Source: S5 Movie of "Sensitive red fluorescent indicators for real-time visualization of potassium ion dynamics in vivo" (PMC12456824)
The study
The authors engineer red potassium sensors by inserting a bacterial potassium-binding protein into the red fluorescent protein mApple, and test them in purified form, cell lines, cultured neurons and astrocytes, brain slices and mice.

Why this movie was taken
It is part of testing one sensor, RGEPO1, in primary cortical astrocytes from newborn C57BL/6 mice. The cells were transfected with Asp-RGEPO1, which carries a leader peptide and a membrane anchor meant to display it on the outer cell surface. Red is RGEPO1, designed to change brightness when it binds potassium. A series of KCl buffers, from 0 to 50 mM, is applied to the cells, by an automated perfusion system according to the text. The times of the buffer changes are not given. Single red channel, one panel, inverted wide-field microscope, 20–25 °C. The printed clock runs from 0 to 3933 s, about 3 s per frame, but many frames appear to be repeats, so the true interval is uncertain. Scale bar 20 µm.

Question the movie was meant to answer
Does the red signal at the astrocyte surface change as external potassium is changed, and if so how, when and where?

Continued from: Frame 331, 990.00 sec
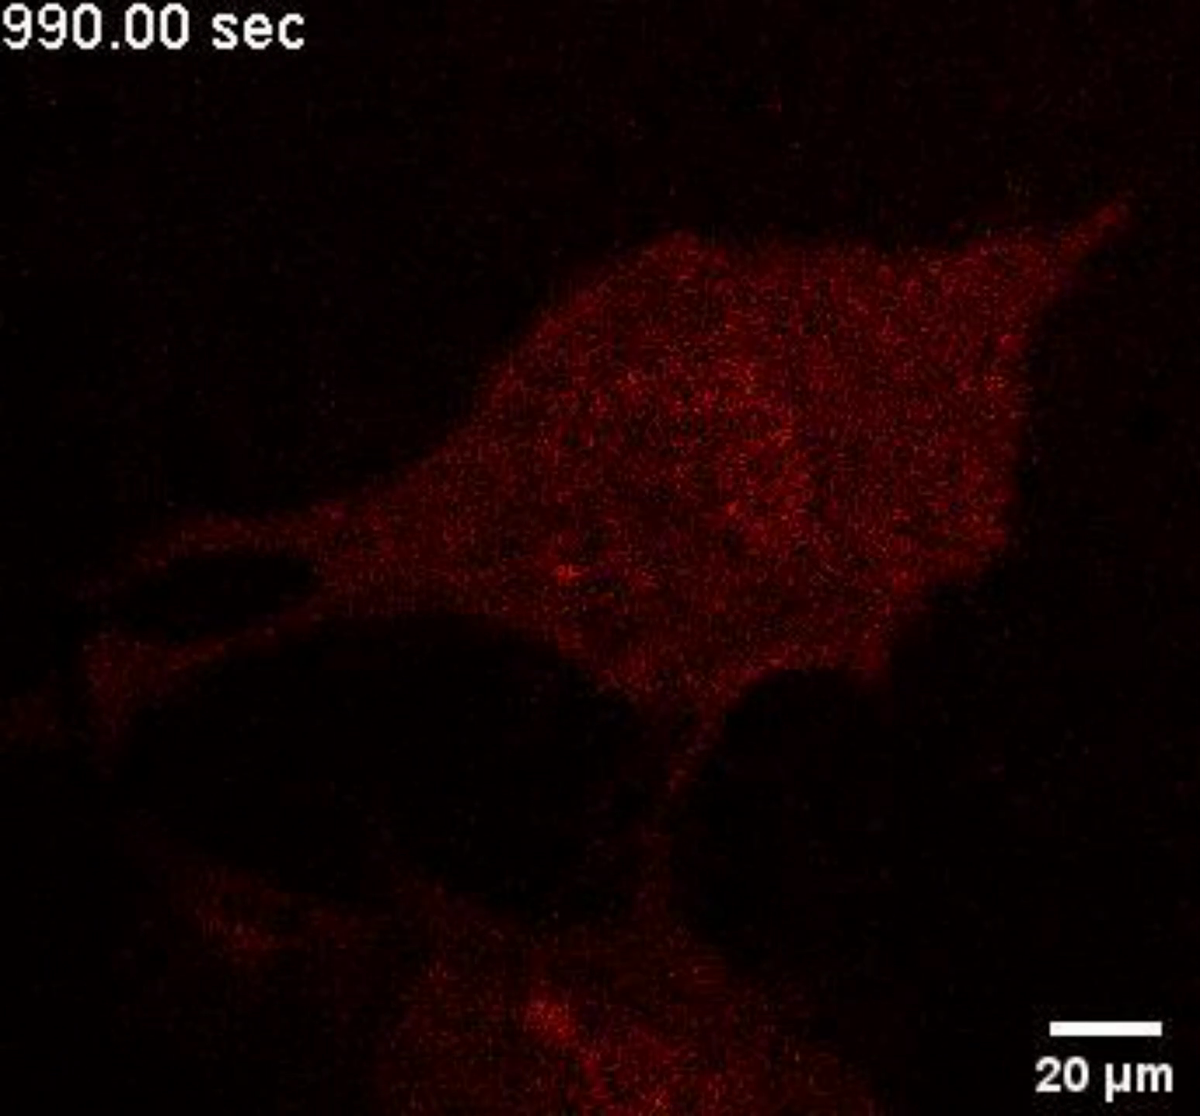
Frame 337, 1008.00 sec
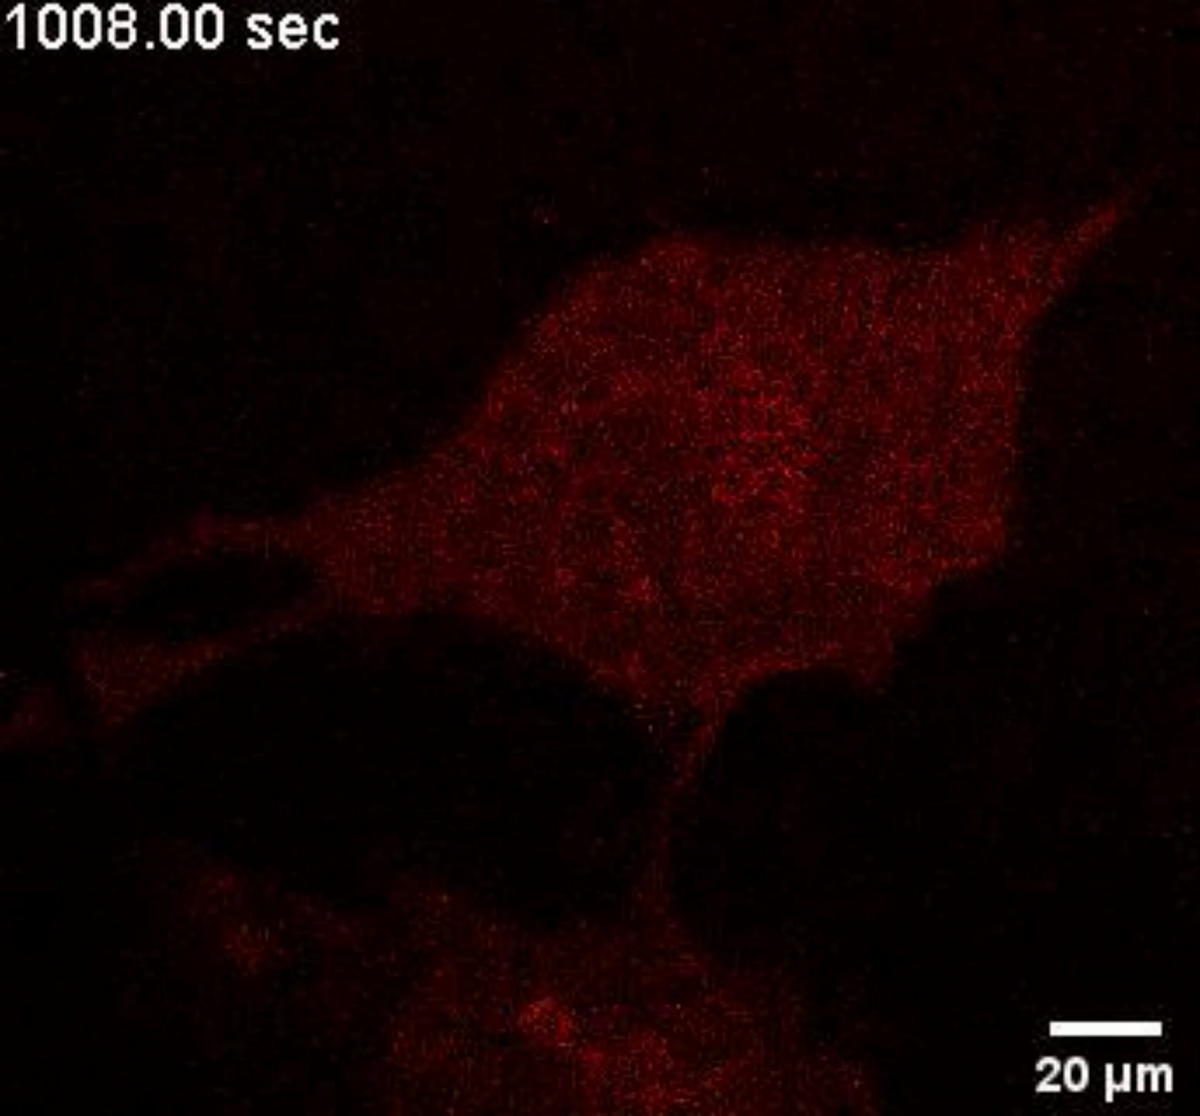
RGEPO1 reports no further potassium rise at the astrocyte. Its signal jumps across the cell body and processes at 999 s, then returns to the 990 s level by 1008 s. As at 783 s, the neighbouring sheet and the cell-free background jump too, the background about doubling, so a momentary change in illumination or detection accounts for it. A brief potassium pulse could not brighten the empty substrate.

The step gained since about 700 s survives in full, so more sensor remains potassium-bound than at the start; the plateau suggests that the 0.5 mM buffer has equilibrated. The central, probably perinuclear region still stands out. The spot in the lower cell body is hard to see in these frames, probably because the surrounding membrane is now brighter. The astrocyte keeps its outline, with no visible swelling.

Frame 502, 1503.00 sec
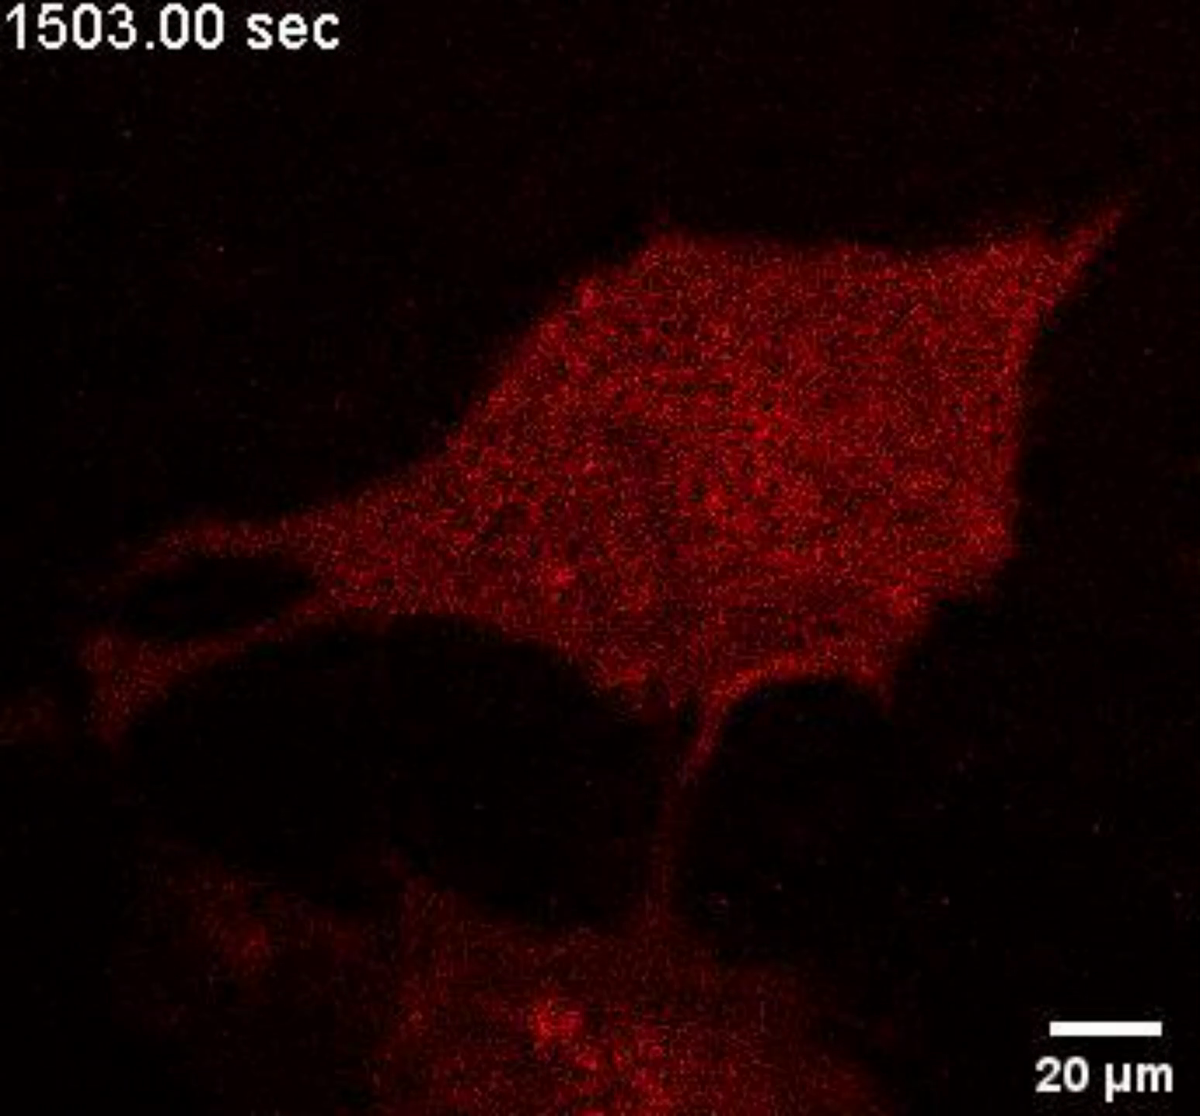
RGEPO1 now reports two further steps of potassium binding. The bath is marked as switching to 1.5 mM KCl at 1062 s; the astrocyte's signal starts to rise at about 1134 s, climbs to about 1240 s and then levels at three times its starting value. A smaller step, about 15%, follows between 1431 and 1485 s with no mark, perhaps another buffer between the labelled ones. The cell-free background stays level. Each step starts late and takes tens of seconds, which fits buffer delivery, followed by a new binding equilibrium.

The astrocyte's body, its processes and the neighbouring sheet rise by similar factors, as expected if exposed membrane responds everywhere. Depolarization by potassium can make astrocyte cytoplasm more alkaline [PMC3511399], which might brighten any internal, pH-sensitive sensor.

The astrocyte also changes shape: the broad base of its process toward the neighbour narrows from about 15 to 6 µm, leaving a thin strand running off the margin. This is probably withdrawal of the membrane web beside the strand. The lower-body spot remains. No swelling is clear.

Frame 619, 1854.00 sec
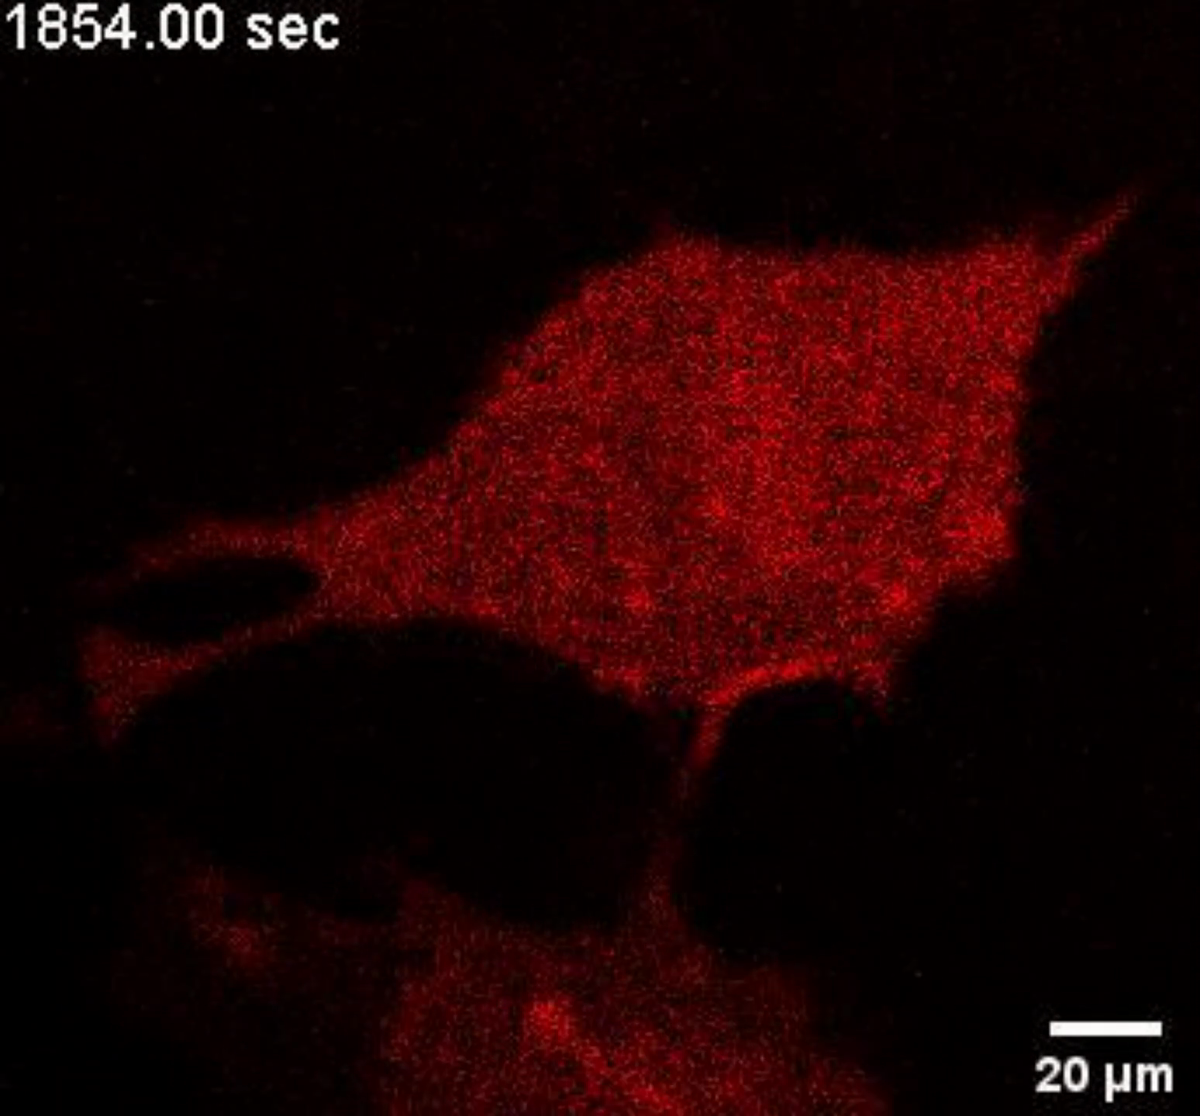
RGEPO1 now reports more potassium binding at the astrocyte after the bath is marked as switching to 8 mM KCl at 1737 s. Its signal is level from about 1540 s and begins to rise at about 1809 to 1818 s, some 75 s after the mark, across the cell body and the bases of the processes. The cell-free background sinks by more than a third between 1836 and 1854 s, so detection is reduced there and the rise is larger than it looks. The lag probably reflects delivery of the buffer rather than binding.

The marks at 0.5, 1.5 and 8 mM show an ascending series, and the sensor was not saturated at the lower concentrations. Eight millimolar is above the resting brain level, in the range reached during strong neuronal activity. The neighbouring sheet gains too.

The lower-body spot fades from about 1620 s and is not distinct at 1854 s, while other small spots stand out, so the vesicle or fold may have moved or left focus. The astrocyte shows no clear swelling.

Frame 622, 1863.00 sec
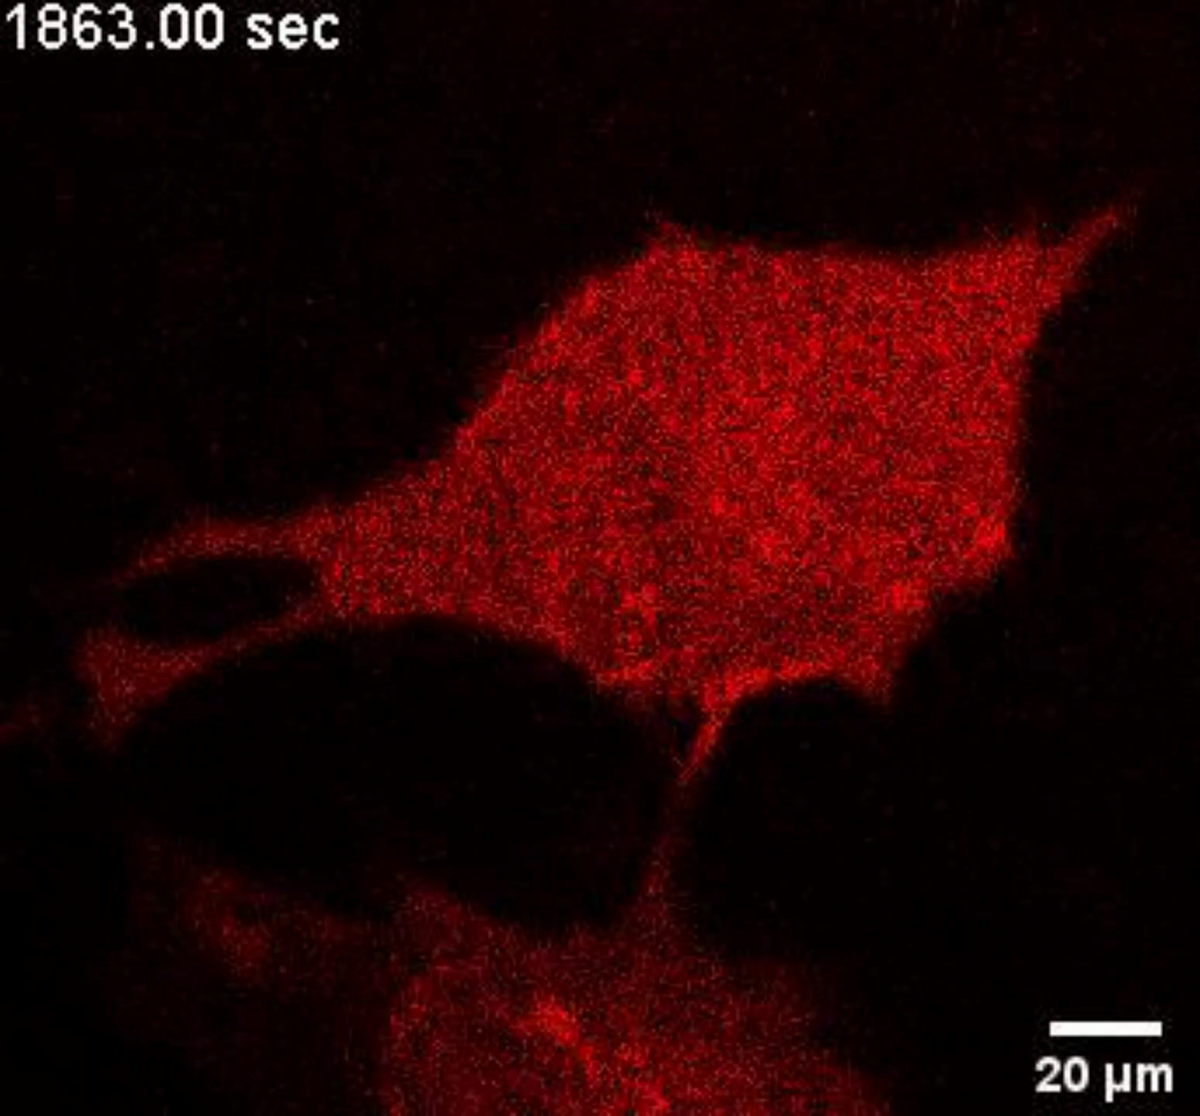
RGEPO1 brightens by about a quarter across the astrocyte's body and processes over these 9 s, and most of this is probably potassium binding as the 8 mM buffer arrives. The cell-free background lifts too, but only back toward its usual level after sinking between 1836 and 1854 s; it does not overshoot as it did in the one-frame jumps at 783 and 999 s. Restored detection therefore explains part of the gain, and also uncovers binding that was building up while the frames were dimmed.

The neighbouring sheet brightens together with the astrocyte, as sensor on exposed membrane should when potassium rises in the shared bath. A rise this fast is compatible with sensor kinetics of seconds, so the pace is probably still set by bath exchange.

The astrocyte keeps its outline, with no visible swelling, and its small marginal bright patches stay in place, so they are probably stable folds or thicker membrane regions.

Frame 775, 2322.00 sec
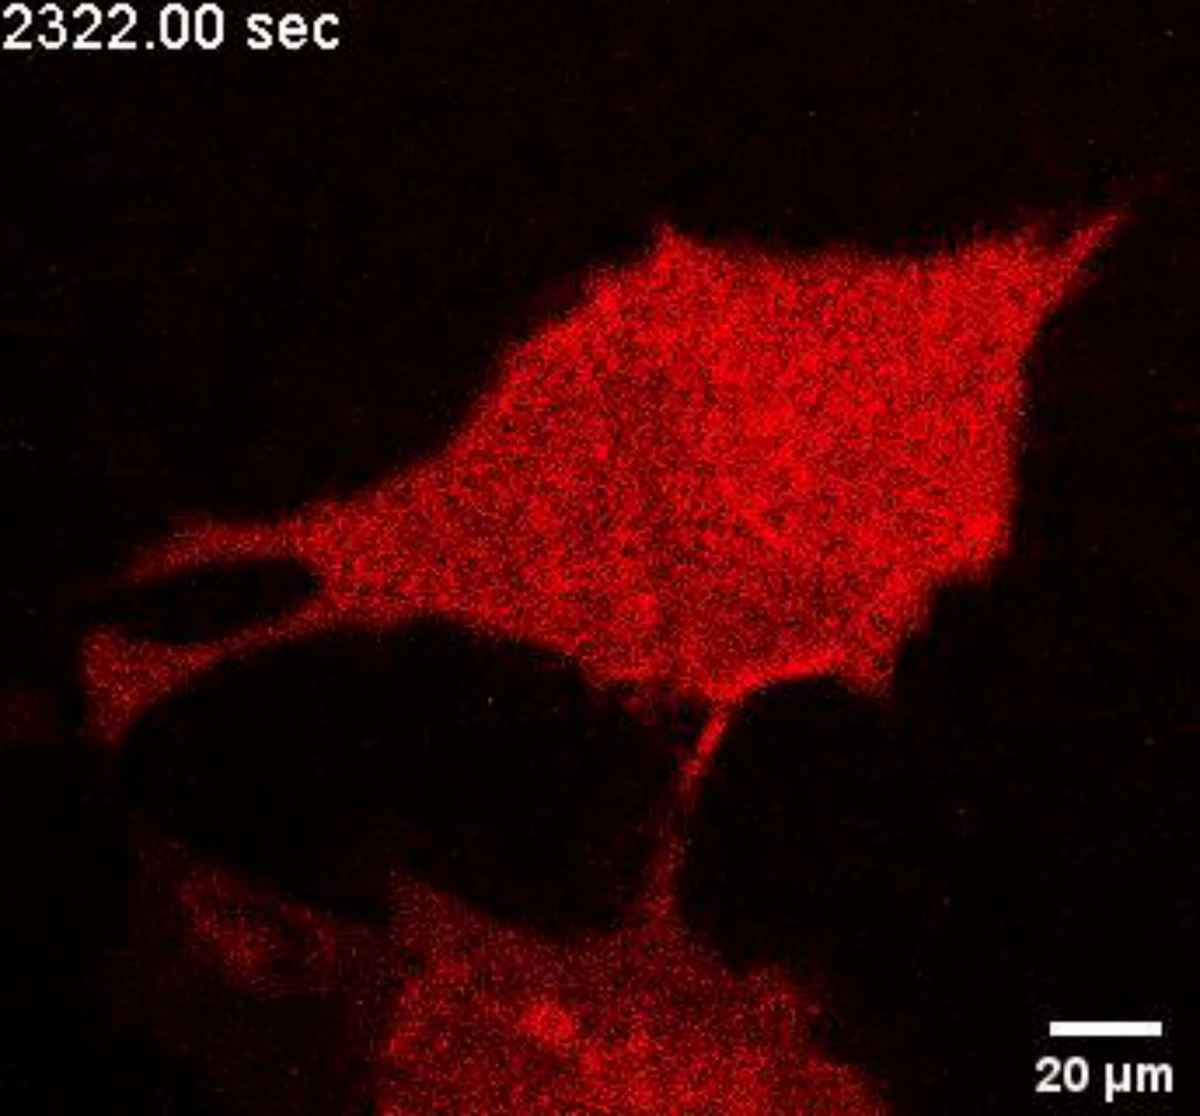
RGEPO1 now reports the full response to 8 mM potassium, the largest step so far. The astrocyte's signal rises steeply to about 1900 s, settles by about 2000 s and stays level to 2304 s at nearly seven times its starting value, roughly double the level before the 8 mM mark, while the cell-free background holds steady. This is what a new binding equilibrium should look like. A slight upturn at 2313 and 2322 s could begin another step, but needs to hold.

The astrocyte's body, its processes and the neighbouring sheet gain by the same factor, so the sheet is dimmer but not less responsive. The central region becomes a rounded patch with a curved edge, clearest at 2097 and 2322 s, probably where the nucleus lifts the membrane, though internal sensor or focus could contribute.

The membrane web beside the base of the process toward the neighbour becomes patchy, with small holes. Astrocytes in brain slices swell in raised potassium [PMC9352931], but no swelling shows in this outline; a change in thickness would be hard to see here.

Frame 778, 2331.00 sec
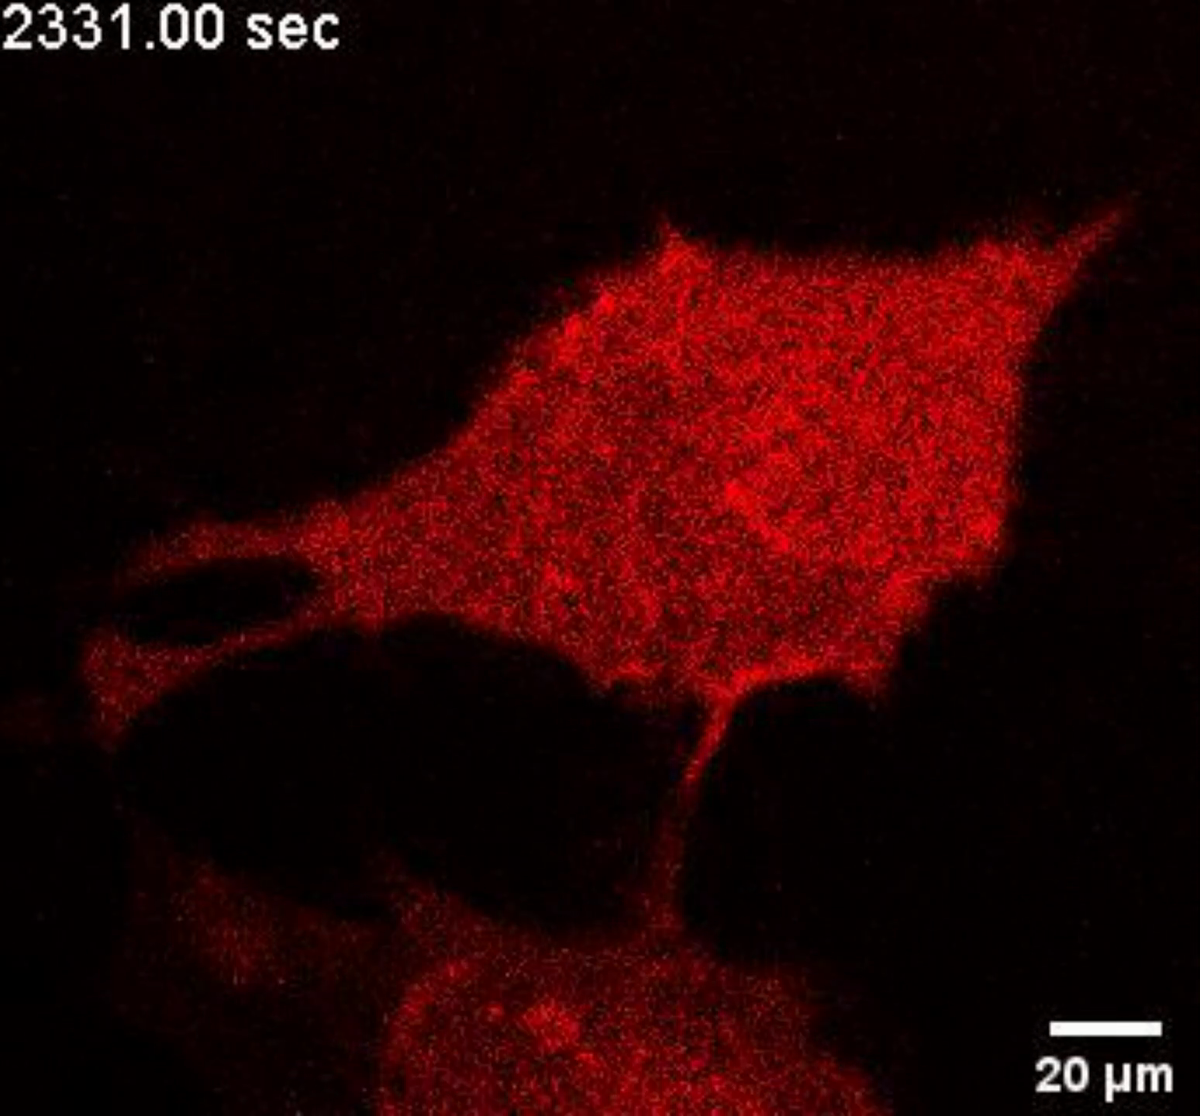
RGEPO1 dims by about 14% across the astrocyte's body and left-hand processes at 2331 s, and the neighbouring sheet dims with it. Sensor on the outer surface would release potassium everywhere if the bath fell, but the cell-free background sinks in the same frame, and single-frame dips of this kind have recurred through the movie. A lapse in detection or focus is therefore more likely, with the bound fraction unchanged. This frame says nothing either way about the slight upturn at 2322 s.

The small patches along the upper-left margin and a short streak beside the presumed nucleus are easier to see while the cell body is dim. The streak lies at the same place in both frames, so it is probably a fold over the nuclear edge or sensor held in perinuclear membranes. The astrocyte keeps its outline, with no visible swelling.

